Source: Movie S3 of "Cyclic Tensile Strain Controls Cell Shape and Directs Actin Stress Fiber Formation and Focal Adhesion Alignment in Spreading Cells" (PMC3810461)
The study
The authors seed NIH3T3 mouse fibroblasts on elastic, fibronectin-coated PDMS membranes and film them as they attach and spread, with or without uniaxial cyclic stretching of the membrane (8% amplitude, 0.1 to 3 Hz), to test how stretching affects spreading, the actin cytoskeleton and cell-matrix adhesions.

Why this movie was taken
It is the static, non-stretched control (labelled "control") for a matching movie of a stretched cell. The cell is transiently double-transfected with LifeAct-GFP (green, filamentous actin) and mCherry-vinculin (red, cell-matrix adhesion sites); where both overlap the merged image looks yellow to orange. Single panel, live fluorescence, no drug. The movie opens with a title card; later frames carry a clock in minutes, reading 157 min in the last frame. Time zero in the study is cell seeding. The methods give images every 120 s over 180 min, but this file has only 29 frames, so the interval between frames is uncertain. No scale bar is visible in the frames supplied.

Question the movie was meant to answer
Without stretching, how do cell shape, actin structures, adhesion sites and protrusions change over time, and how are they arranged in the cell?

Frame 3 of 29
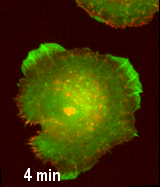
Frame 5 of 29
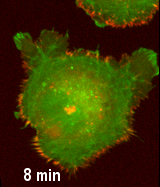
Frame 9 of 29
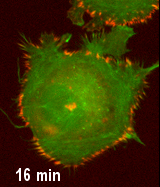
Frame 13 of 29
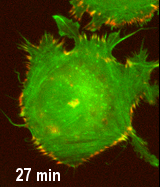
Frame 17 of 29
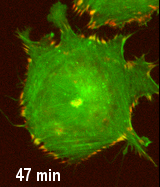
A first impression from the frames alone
Internal asymmetry present from about 4 min matches the direction the cell later grows. At 4 min the LifeAct-dotted, thicker cytoplasm already lies to the right and upper right of the vinculin-poor disc (probably the nucleus), while the failed-spreading cleft lies on the left. The puncta stay on that side. After 107 min the right and lower right gain ground while the left gives way. The notes date polarity to about 107 min. Inference: organelle position or the side that spread last may bias later polarity, even though protrusions first appear on several sides. One cell could match by chance, and the puncta could simply mark thick cytoplasm.

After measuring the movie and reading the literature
Off-centre nucleus, not an early compass
In this single unstretched spreading cell the nucleus starts off-centre on the left, so its dotted, thick cytoplasm appears on the right; the cell later gains ground at the lower right, but the match is loose and only one cell could be tested.

The decisive test, whether early internal asymmetry predicts later direction across many unstretched cells, cannot be run here: there is one such cell. What follows describes that cell.

When it flattens, its interior is lopsided. From 4 min a vinculin-poor disc, probably the nucleus, lies about 28 px left of the cell centre, with dotted, brighter cytoplasm to its right. Green signal around the disc is highest on the right in 8 of 8 sampled frames from 4 min. A cleft opens left at 2 min and is filling within minutes. Drift, bleaching or display rescaling do not make this.

The proposed meaning is weaker. First, the early dots are not specifically gathered on the right. In non-nuclear cytoplasm they show a significant rightward excess in 0 of 10 frames from 4 to 22 min, at two thresholds; the same test finds one in 5 of 10 frames after 67 min, or 2 of 10 at the stricter threshold. They do cluster towards the cell centre, and a slight upward tendency recurs, so they are not evenly scattered. 'Puncta right of the nucleus' mostly restates 'nucleus on the left'. Second, direction matches loosely: the late long axis is 45-70 deg from the early vectors, and late displacement (about -20 deg) 20-45 deg from them; early growth was up-right. Third, elongation starts near 77 min, not 107, with a burst of lower-right growth from 67 to 77 min.

Several results favour the first reader. Whole-film displacement, 27 deg, is near the early vector. The nucleus and a red aggregate drift right from about 20-40 min, before elongation and while left adhesions are steady. The one stretched cell also grows roughly away from its off-centre nucleus, but stretch sets its axis and its edge defect lies elsewhere. The phase-contrast film cannot be used.

The source paper shows this cell in Figure S3A and never mentions organelle position; all eight figures were viewed (text 16, 20). Spreading fibroblasts are known to polarise rear-first with mass slightly rearward (PMC7463699); in RPE1 cells the nucleus-Golgi axis does not predict direction far ahead (PMC8963884).

Verdict: a real off-centre nucleus, seen in one cell, and an inconclusive coincidence with later growth. Cause is untested: it would need many unstretched cells with nuclear and centrosome markers, and early displacement of the nucleus.

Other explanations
(1) Chance agreement of one broad direction. For: N = 1; an arbitrary direction falls within 40 deg of another about 22% of the time; axis 45-70 deg off. Against: whole-film displacement within about 30 deg, and the same sign in the stretched cell. About 45%.
(2) Shared cause: the poorly spread side becomes the weak rear, and nuclear position is another consequence. For: left and lower left shrink after about 27 min. Against: the cleft fills within minutes and left adhesions hold until about 57 min. About 30%. Untested.
(3) First reader's reading: early organelle position or cleft biases later polarity. For: internal drift precedes elongation; sign agrees in both fluorescent cells. Against: late axis, early growth direction, no early rightward excess of puncta; in RPE1 cells the nucleus-Golgi axis does not predict direction far ahead. About 12%. Untested without perturbation.
(4) Neighbour at the upper right suppresses growth there. For: contacts visible, upper right shrinks late. Untested; about 20%.
(5) Drift, bleaching or rescaling: excluded for the early nuclear offset (within-frame, in two channels); not fully excluded for absolute late shifts. These rivals overlap, so figures do not sum to 100%.

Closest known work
PMC7463699 (opened), nearest: Rat2 fibroblasts spreading on fibronectin. Same: random protrusions, then polarity; nucleus and dry mass slightly rearward; introduction says spontaneous polarity is mostly rear-first and that local loss of adhesion makes that side the rear. Differs: passages read do not test whether early nuclear offset predicts direction.
PMC8963884 (opened): RPE1 cells; nucleus-Golgi axis 'does not predict the direction of migration', but aligns about 2 h before escape from a pattern. Differs: already spread cells; speaks against long-range prediction but allows alignment shortly before movement.
PMC6373915 (opened): mouse fibroblasts on wrinkling substrate; Golgi position precedes nuclear reorientation. Differs: guided by topography.
PMC3810461: source, opened.
Left as new: only a single-cell time course of nuclear offset from 4 min in an unstretched NIH3T3 cell, with internal drift before elongation. Not a new principle.

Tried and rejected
First segmentation failed on frame 2, redone. First puncta detector picked fibre peaks; replaced by a round-spot detector at two thresholds. My earlier wording that puncta fit an even scatter was wrong: they cluster towards the cell centre; only a rightward bias is absent early. Movie S1 as a many-cell test: rejected. Stage drift as cause of the early internal shift: rejected to about 57 min; later 0.5-2 px shifts mix adhesion sliding with possible registration. Neighbour effect: untestable. Failure to find an early rightward excess does not rule out one smaller than about 2 SD of the random placement.

